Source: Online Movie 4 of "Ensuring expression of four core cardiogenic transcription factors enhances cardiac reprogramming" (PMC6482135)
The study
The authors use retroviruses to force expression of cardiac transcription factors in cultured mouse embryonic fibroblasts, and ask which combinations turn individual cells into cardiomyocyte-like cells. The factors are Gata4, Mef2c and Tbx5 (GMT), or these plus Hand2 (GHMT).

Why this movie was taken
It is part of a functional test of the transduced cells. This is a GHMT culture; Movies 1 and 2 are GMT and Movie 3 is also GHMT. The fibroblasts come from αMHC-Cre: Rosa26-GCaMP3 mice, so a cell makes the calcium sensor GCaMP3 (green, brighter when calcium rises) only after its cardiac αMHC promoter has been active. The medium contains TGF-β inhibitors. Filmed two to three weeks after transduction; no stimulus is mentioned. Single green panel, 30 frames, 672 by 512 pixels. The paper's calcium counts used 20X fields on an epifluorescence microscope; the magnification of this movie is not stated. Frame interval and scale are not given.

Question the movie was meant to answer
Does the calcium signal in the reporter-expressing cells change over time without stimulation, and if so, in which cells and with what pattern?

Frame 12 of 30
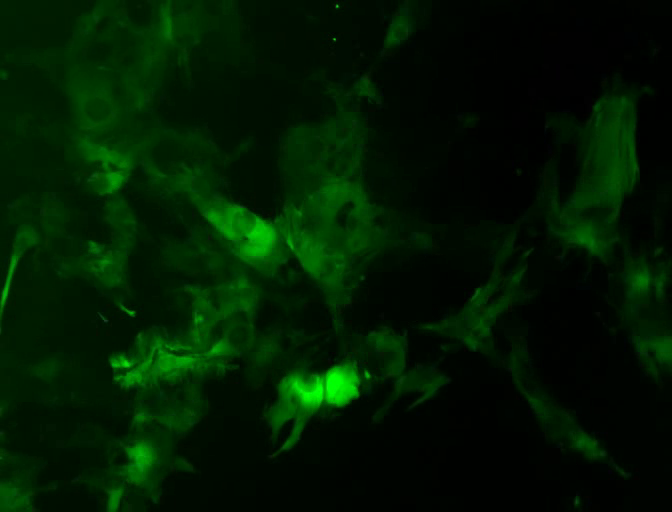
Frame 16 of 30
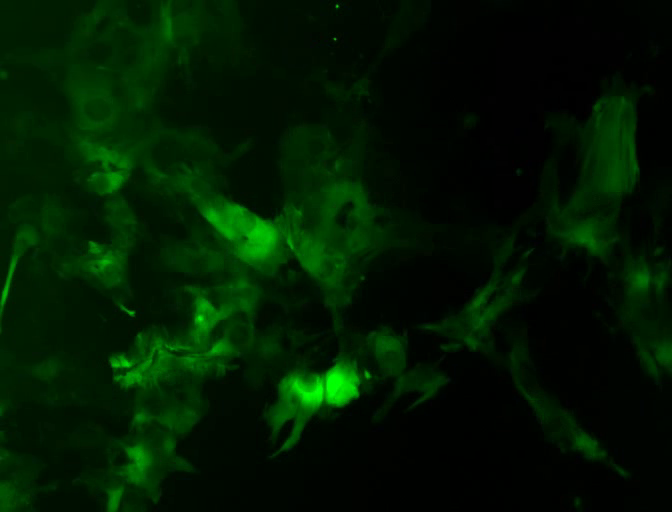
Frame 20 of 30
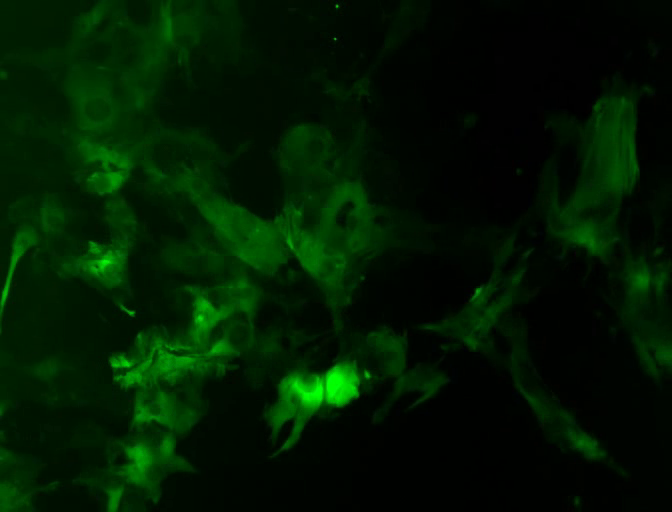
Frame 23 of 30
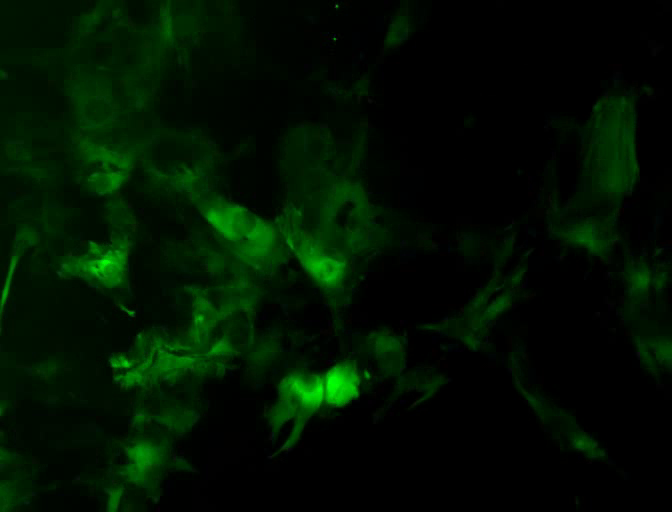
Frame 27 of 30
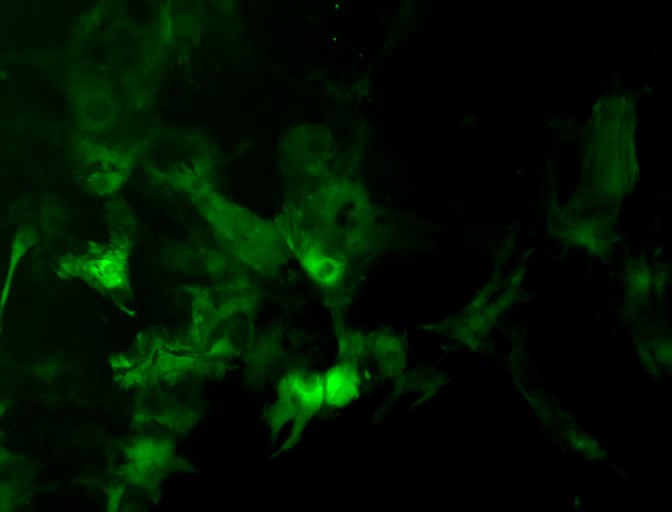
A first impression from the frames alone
The star-shaped cell brightens without oscillating and reveals a mesh-like cytoplasm and a nucleus no longer clearly dark. The perinuclear region is nearly invisible at first, climbs over about 15 frames and then stays high with no superimposed transient. By the last third the cytoplasm shows a holey, mesh-like texture, a round nucleus with a bright rim and little interior darkness, and a tail joined to a rod-like tip that was already bright at frame 1. In other cells nuclear filling by GCaMP accompanies poor health or long expression, and a holey cytoplasm can mean vacuoles. The cell may be going through calcium overload, entry by membrane damage, or slow store-operated entry. Fresh recombination and sensor synthesis is possible only if frames are tens of minutes apart. A high fixed expression level may simply have become visible.

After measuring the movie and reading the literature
One cell's calcium signal spreads from its edge
In one film of fibroblasts being turned into heart-like cells, one star-shaped cell did not flash like the five flashing spots measured around it but filled slowly with calcium-sensor light from a spot on its upper edge, nucleus included, and stayed bright until the film ended; the cause is untested.

What cannot be tested comes first. This movie has no calcium-insensitive reference, no death dye, no frame interval and no recovery period, and the event is one cell in one movie. Cause and mechanism are therefore inference.

What is seen is solid. Five measured spots around this cell flash, some jumping from about 35 to 90 or more grey levels within a frame. The star-shaped cell at about (110,268) instead climbs smoothly from about 30-37 to 157 and shows no flash on top. Neighbour, rod tip, drift and codec checks exclude a general image change.

The first reader missed that the rise spreads. A spot on the upper edge brightens first; half-rise then moves outward from frame 12 to frame 26 over about 55 px. The order holds in four separate sectors (r 0.94-0.98) and without the edge spot. A simulated simultaneous rise with the same brightness maps and noise does not imitate it (0.06-0.16). Less favourable: order is weaker with fold thresholds (0.77-0.86), and timing correlates moderately with starting brightness (-0.45).

Other parts of the report fail. The mesh is there from frame 1. The nucleus is not clearly dark at the start, dips relative to its rim as the front passes, and ends where it began. The tip does not brighten.

A true calcium rise is likely (about 85%). New sensor would not cross a cell in order, and sensor from a neighbour is unlikely because the surroundings lose under 1% of what the cell gains. Whether this is overload in a stressed cell (about 45%) or a long physiological signal (about 40%) is open: no damage is visible and the plateau lasts only a few frames on film. Diffusion with a cooperative sensor comes near the timing and sharpness and fails mainly on how full the far side becomes, so regenerative spread is only a possibility.

No clear repeat was found in Movies 1-3. Movies 1 and 3 hold weaker ramps, and in Movie 2 a retracting cell brightens.

The paper counts flashing cells in Fig. 4E and describes nothing like this in the text, Figure 4 or supplement read. The nearest work opened shows calcium spreading from a laser hole within one cell and slow sustained rises after cardiac cell killing. What remains new is an unstimulated example, n = 1, in a reprogramming culture. Timed imaging with a red reference, propidium iodide, calcium removal and longer filming would decide.

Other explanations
1. Long physiological calcium signal (store-operated, mechanosensitive, very slow wave), about 40%: cannot be separated from overload; the film ends at the plateau.
2. Cell compaction or thickening, about 4%: seen in Movie 2's retracting cell, but the star's fine structure and tip stay in place.
3. Sensor protein arriving from a fused neighbour, about 3%: surroundings lose 1,335 summed grey levels while the cell gains 196,278.
4. New recombination and sensor synthesis, about 2%: would not cross the cell as an ordered front; rests on inference because the interval is unknown. Movie 2's retraction shows that a film of this set can span slow cell movement, so elapsed time may be longer than flashes suggest; this counts against using speed as proof.
5. Focus, exposure, codec or brightness-dependent timing, about 2%.
6. Nuclear GCaMP filling as an event: not supported, nucleus/rim ratio starts and ends near 1; widefield blur prevents a clean test.
7. New vacuoles: not supported.
8. Unknown, about 4%. A trigger shared with the spot at (95,178) is possible, but the area between, (118,225), is flat.

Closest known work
Nearest: PMC7895973 (opened, passages): laser hole in MCF7 cells with GCaMP6s; calcium spreads from one edge point within one cell, peaks at about 5-7 s, then decays. Same: one-point spread within a cell. Differs: induced injury, decay, cancer cell.
PMC7771078 (opened, passages): killing one myocardial cell sends a slow (4-9 um/s) sustained rise through neighbouring cardiomyocytes, a fast transient in non-myocytes. Same: slow and sustained in cardiac cells. Differs: between cells, induced, often recovers.
PMC11232372 (opened, passages): injured neurons become 'GCaMP-filled' and silent. Differs: neurons, steady state, death dye used.
PMC6800441 (opened, passages; same mouse reporter, GHMT) and PMC3935923 (opened, passages): count flashing or active reprogrammed cells only. PMC13448802 (opened, passages): higher cytosolic calcium aids reprogramming; no front. PMC5904127: search result only.
Left as new: only that such a rise appeared without a stated stimulus, in one cell of a reprogramming culture.

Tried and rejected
Exposure, codec, drift, focus and clipping. Simultaneous rise made to look ordered by brightness differences: simulated, rejected. Donor neighbour: no matching loss. Tip rise, new mesh, and nuclear filling as events. Passive diffusion: linear sensor rejected, cooperative sensor not rejected. Clear repeats in Movies 1-3: none. Timing: no AVI file or interval available, so no speed in um/s.

